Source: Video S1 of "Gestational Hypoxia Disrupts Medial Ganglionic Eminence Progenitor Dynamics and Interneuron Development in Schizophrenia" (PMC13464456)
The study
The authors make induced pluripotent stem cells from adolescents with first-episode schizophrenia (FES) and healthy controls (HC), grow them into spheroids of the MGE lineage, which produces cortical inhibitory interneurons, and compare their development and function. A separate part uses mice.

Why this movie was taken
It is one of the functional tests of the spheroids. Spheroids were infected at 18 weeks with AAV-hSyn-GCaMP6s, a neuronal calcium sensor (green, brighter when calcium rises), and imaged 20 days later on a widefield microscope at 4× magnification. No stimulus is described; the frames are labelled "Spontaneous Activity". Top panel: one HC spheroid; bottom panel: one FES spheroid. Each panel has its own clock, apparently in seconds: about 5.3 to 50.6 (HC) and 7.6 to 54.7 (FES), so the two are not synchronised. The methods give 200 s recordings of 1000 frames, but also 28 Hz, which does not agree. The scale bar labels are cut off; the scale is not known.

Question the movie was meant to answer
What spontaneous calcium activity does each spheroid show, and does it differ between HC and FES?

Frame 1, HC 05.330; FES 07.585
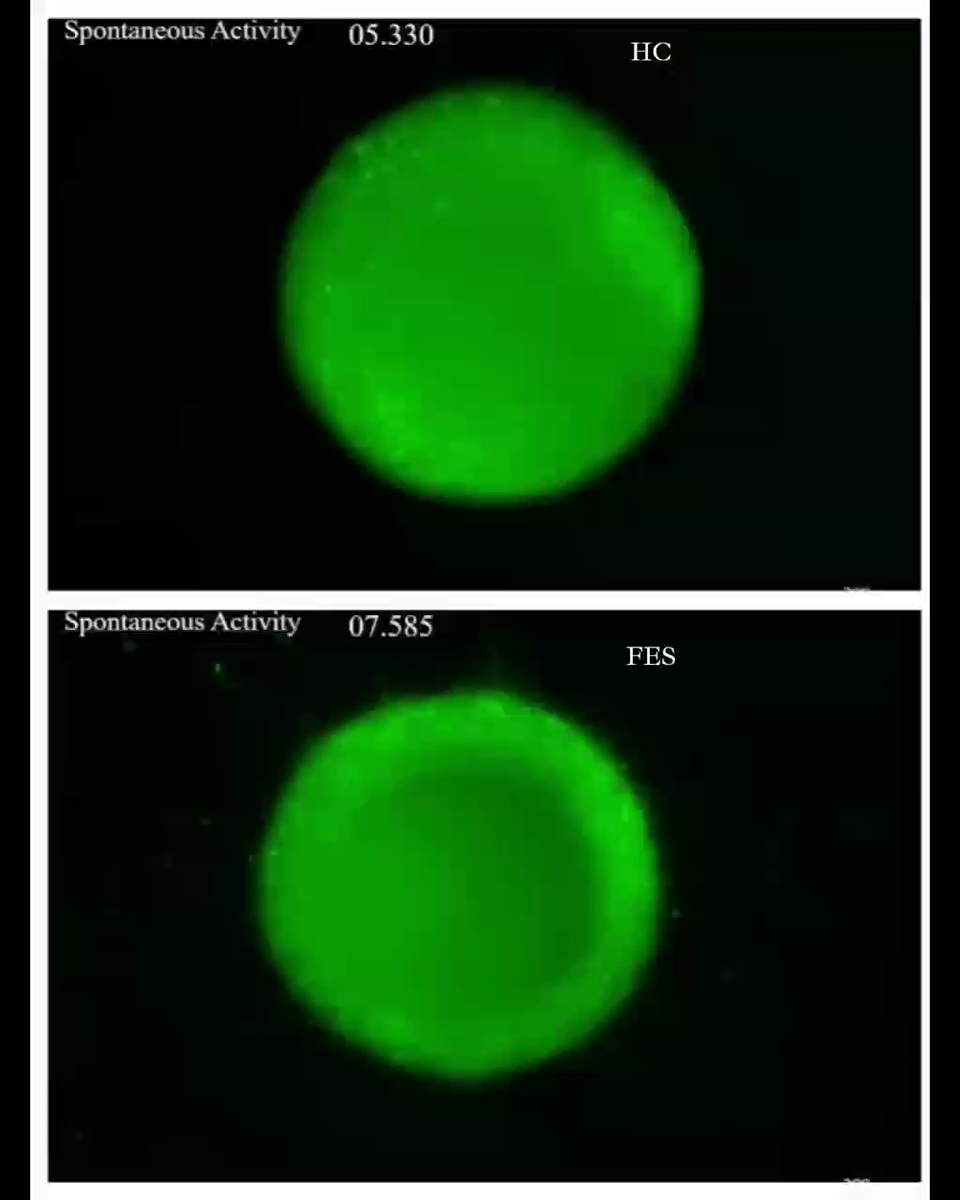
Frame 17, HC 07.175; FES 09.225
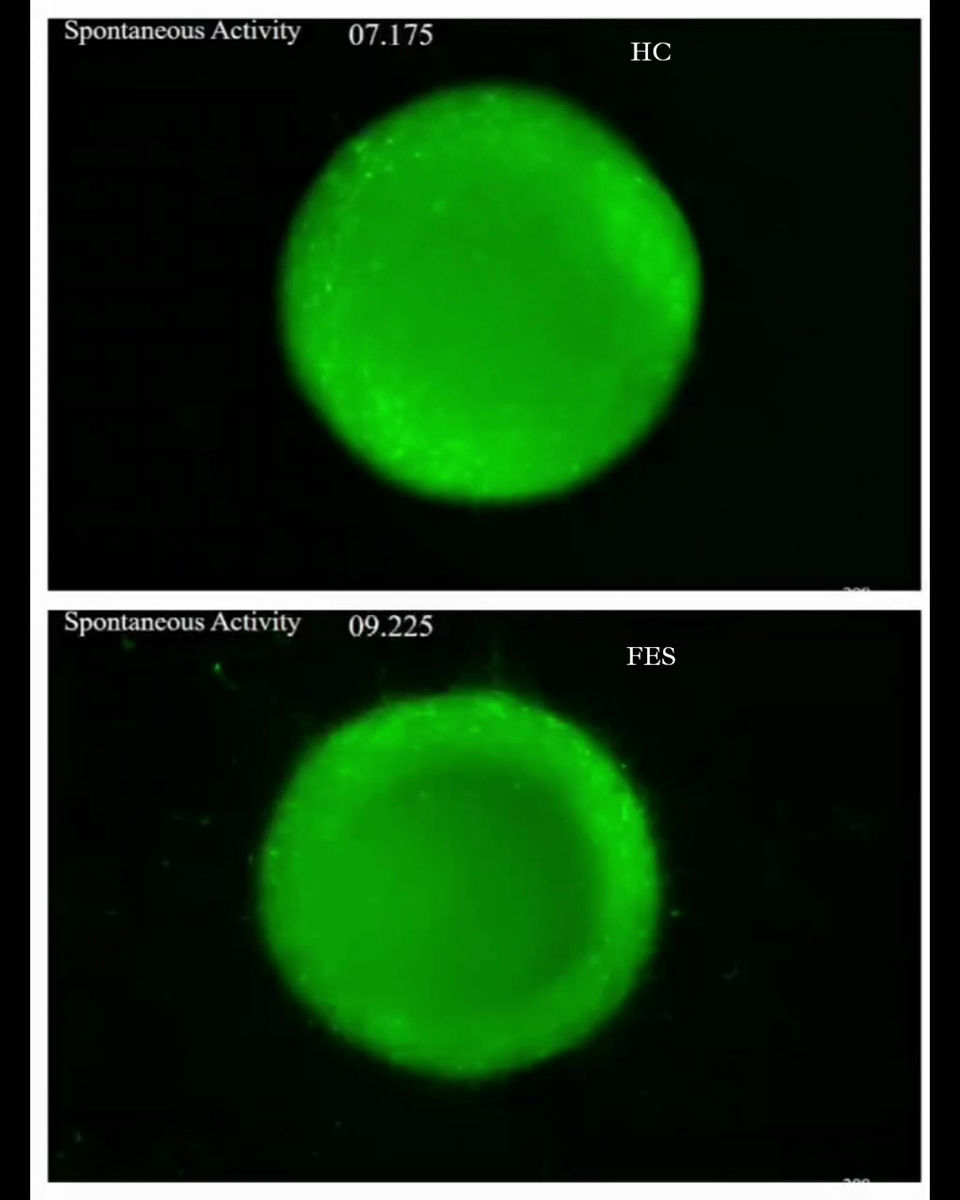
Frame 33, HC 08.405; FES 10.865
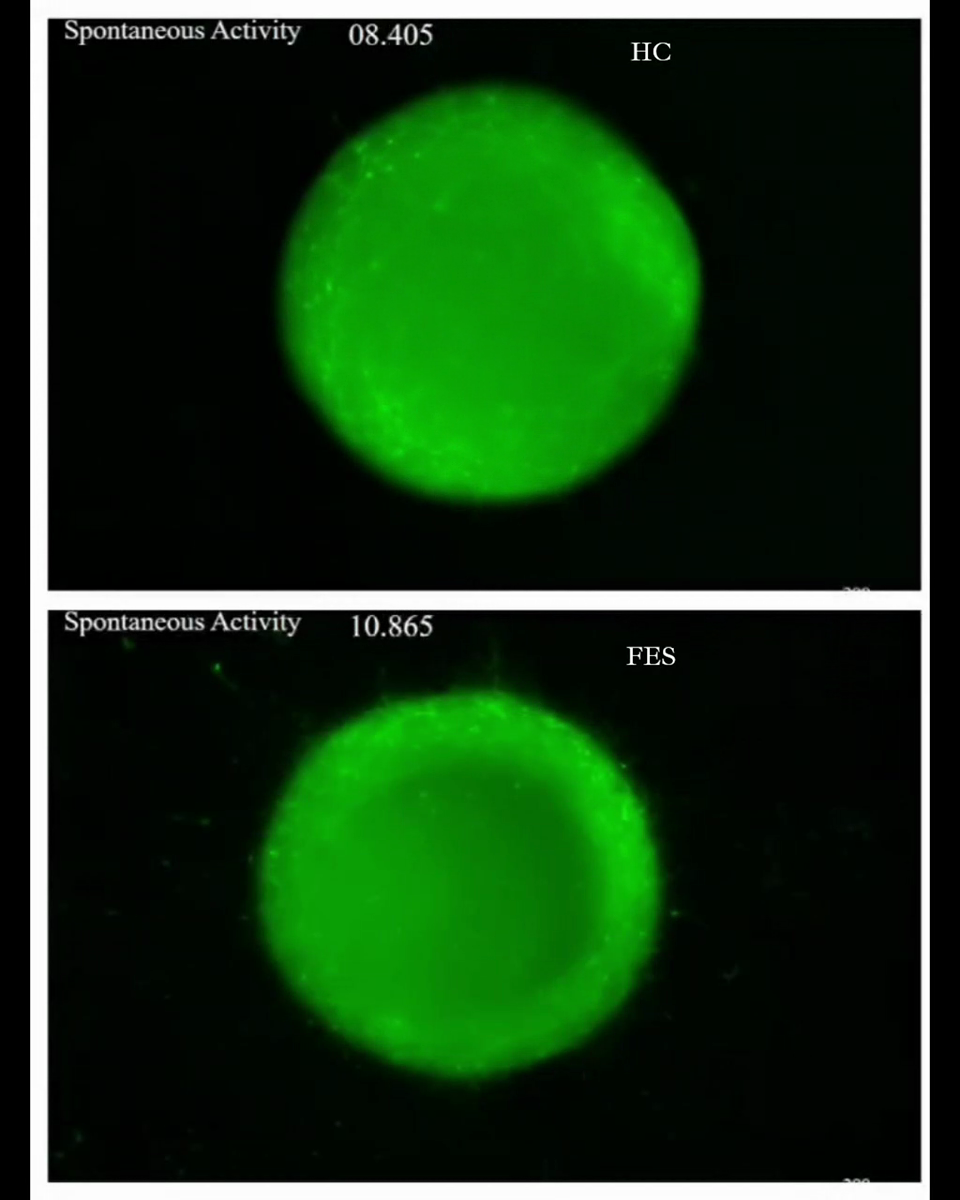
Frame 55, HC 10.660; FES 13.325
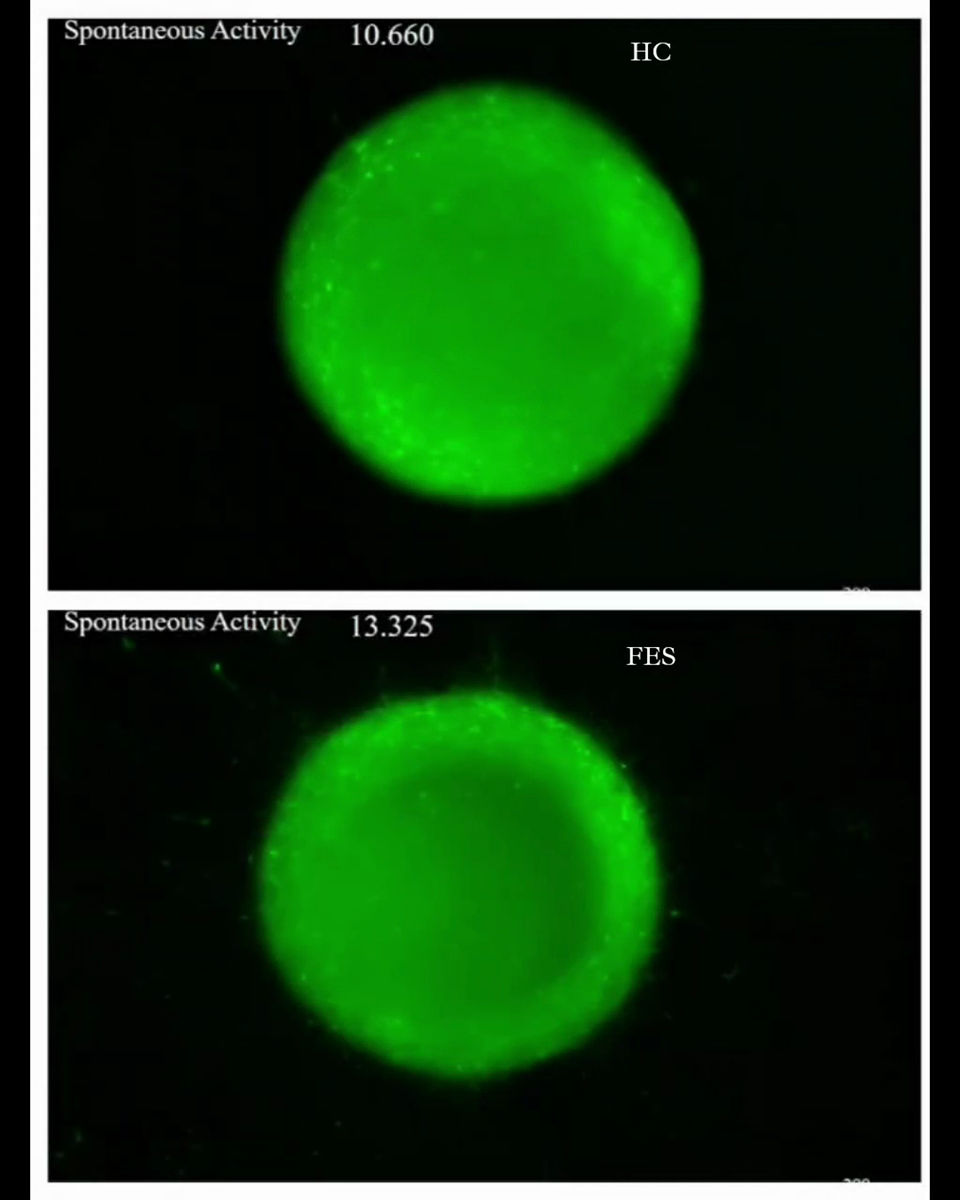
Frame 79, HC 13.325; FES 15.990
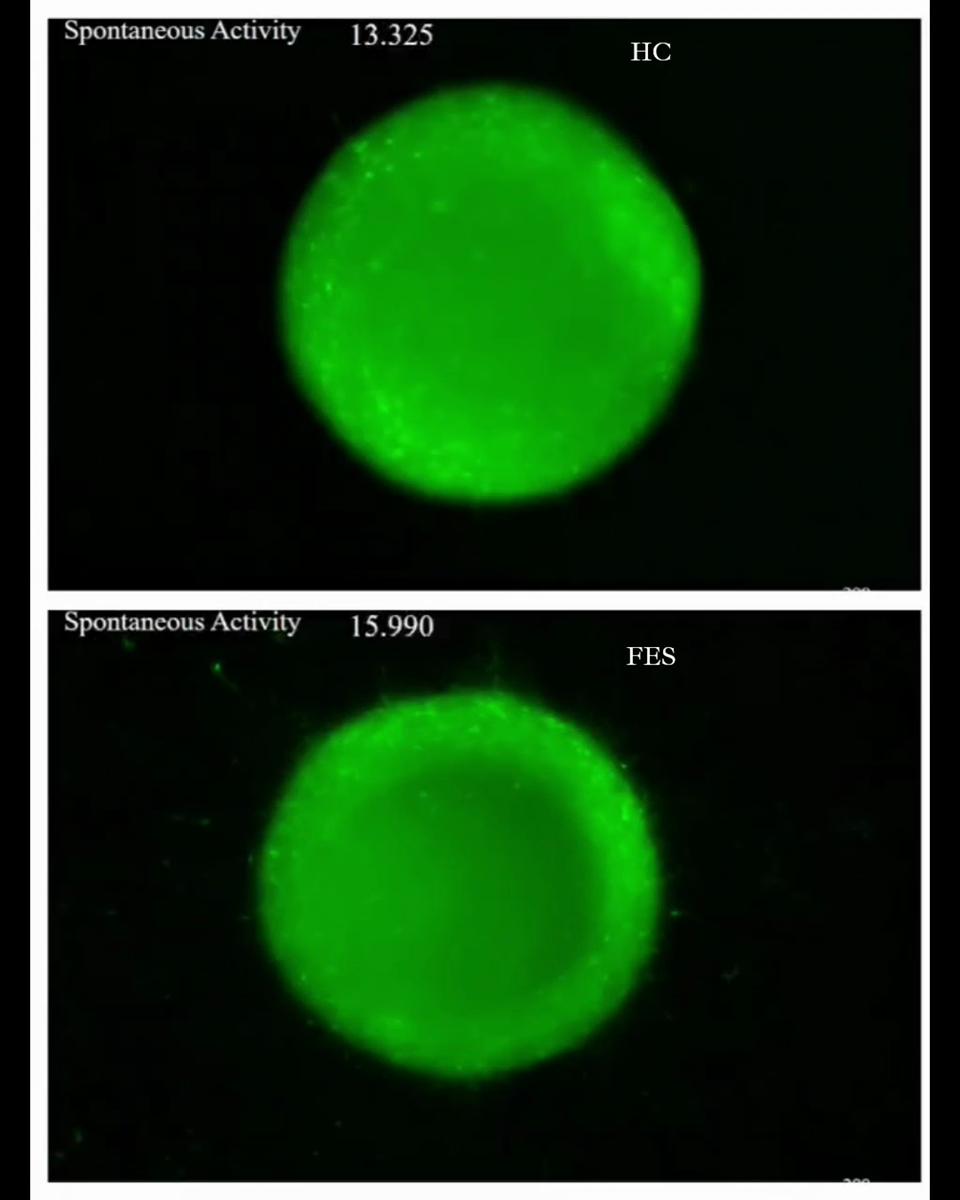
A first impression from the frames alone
Interneuron-lineage tissue produces a near-periodic shared calcium rhythm without a described stimulus. Seen: the HC margin shows fourteen fast-rising, slower-falling GCaMP6s rises between about 6.3 and 47.8 s on its clock, averaging 3.2 s apart (gaps 2.7-4.2 s). All but one gap lies between about 2.7 and 3.5 s, although the clock advances in 0.205 s steps, so part of the scatter is sampling. Known: mature GABAergic networks usually restrain one another, whereas GABA can depolarise immature neurons. Inference: this MGE-lineage tissue has an excitatory drive, which could be depolarising GABA, residual glutamatergic cells, gap junctions or pacemaker cells. A refractory period followed by quick ignition would give this regularity. Which drive acts in tissue about 21 weeks old is unexplained by the background.

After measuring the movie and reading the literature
Control interneuron spheroid pulses every three seconds
One control human interneuron-lineage spheroid brightens around its whole margin about every 3.2 seconds without a described stimulus; this is real but already plotted and called "regular oscillatory" by the authors, and what drives it cannot be told from the movie.

No test of mechanism exists: no drug was applied, there is one control spheroid, and no second movie. What excites this inhibitory-lineage tissue therefore cannot be told.

The pulsing itself is real. Reading the printed clock on every frame gives fourteen rises in the control margin, 3.19 s apart, SD 0.39 s, CV 0.12, with twelve of thirteen gaps between 2.69 and 3.52 s. Each rises over about 1.15 s and falls over about 2 s. Twelve of twelve margin sectors join all thirteen events scored, with mean lags under one 0.205 s tick; light scatter in a widefield image may exaggerate this.

The main artefact to fear was compression, because video keyframes fall every 3.03 s on this clock. Masking them leaves all fourteen events and the same spacing, and only 3.7% of the upward change occurs there. Lamp flicker fits poorly: the fractional rise is 0.21 at the top, 0.11 at the right and 0.04 in the core. Movement is under 0.3 pixel and sharpness does not follow the signal. The patient panel lacks the rhythm, but half its change sits at keyframes, so very small events could have been erased.

Random ignition, alone or after 2 s of dead time or less, is excluded. A 2.5 s dead time is not, so the first reader's refractory period with quick ignition is allowed, not proven. Longer gaps precede larger rises mainly because the trough is deeper; peaks change little.

On the drive, the evidence divides. The paper's cells are young interneurons, its 16-week cells map mainly to gestational week 9-12 neurons, and no glutamatergic cluster is labelled. That suits depolarising GABA or electrical coupling. Mouse ventral cultures argue otherwise: they scarcely burst at baseline, burst more when GABA-A is blocked, and need glutamate receptors. The paper's own electrode bursts are also slower than this rhythm.

The observation is already published. Figure 1K plots the same kind of trace, its caption says "regular oscillatory calcium activity", and the graphical abstract draws it. The figure's spacing, about 4.6 units on an axis mislabelled "Days", suggests a different stretch. I could not open the image of Figure S2F. What remains is a description of timing and a fair follow-up question: separate tests with gabazine, bumetanide, AMPA/NMDA blockers and a gap-junction blocker.

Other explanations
1. Depolarising GABA, 40%. For: cells are mainly young DCX+ interneurons, some SST+, no PV detected; the paper's Sankey maps 16-week cINs mainly to gestational week 9-12 neurons; human GABAergic cultures show an NKCC1-to-KCC2 sequence (PMC11275104). Against: in mouse ventral cultures GABA-A block massively increases bursts (PMC12790722). Needed: gabazine, bumetanide, GABA reversal potential. Not done.
2. Off-target glutamatergic cells, 35%. For: in the same mouse study AMPA/NMDA block stops bursts. Against: no glutamatergic cluster in the source atlas and no such marker found in the text or supplement searched. Absence of a label is not absence of cells. Needed: blockers and staining. Not done.
3. Gap junctions or pacemaker cells, 25%. Compatible with sub-tick synchrony; nothing else for or against. Needed: gap-junction blocker, TTX. Not done.
4. Lamp or gain flicker, under 3%. dF/F ranges 0.04-0.21 within one spheroid, waveform asymmetric. The black background cannot test it.
5. Movement or focus, under 2%.
6. Video compression, under 2%. Keyframe period is close to the rhythm but masking keyframes leaves 14 of 14 events.
7. Time base. Frames advance unevenly; gaps are more regular by clock (CV 0.12) than by frame (0.20). If 28 Hz were true the period would be near 0.6 s, but 0.205 s x 1000 = 205 s agrees with the stated 200 s.

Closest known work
PMC13464456 (source, opened): the same observation, stated and plotted. Left over: interval statistics, sector timing and the untested question of drive.
PMC12790722 (opened passages; nearest other paper): mouse ventral telencephalic cultures rich in GABAergic cells show almost no network bursts at baseline, many after bicuculline; AMPA/NMDA block stops bursts. Differs: mouse, 2D; the HC spheroid pulses without drugs.
PMC13083800 (opened passages): mouse ventral forebrain organoids on MEA, more modular than dorsal; drug tests in dorsal organoids.
PMC11275104 (opened passages): human iPSC GABAergic cultures with network bursting and synchrony and NKCC1/KCC2 expression; 2D, six weeks.
PMC12277819 (opened passages): ganglionic eminence organoids; network recordings in assembloids.
PMC9832822 (opened passages): ventral forebrain organoids, altered calcium signalling; passages read describe KCl-evoked signals in neurons.
PMC7758289 (opened passages): Rett dorsal and ventral organoids; calcium data read are from dissociated dorsal organoids.
PMC6739638 (abstract only): synchronous calcium transients in cultures from human cerebral organoids.
PMC5572250 (abstract only): giant depolarising potentials from GABA and glutamate.

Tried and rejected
Lamp, movement, focus, clipping, playback and keyframes, as above. A travelling wave: mean sector lags under one tick, so none can be claimed; the deep-core lag is untrusted. Bigger bursts after longer rests: the r=0.91 between gap and next rise is mainly trough depth (r=-0.89), though peak level has a weaker positive relation (r=0.51) in the same direction, so a small effect is not excluded. The thresholded-area change of 0.3% that follows the signal, r=0.96, is probably brightness at the edge, but a small contraction or swelling was not separately excluded. Matching Figure 1K to this clip by eye failed.

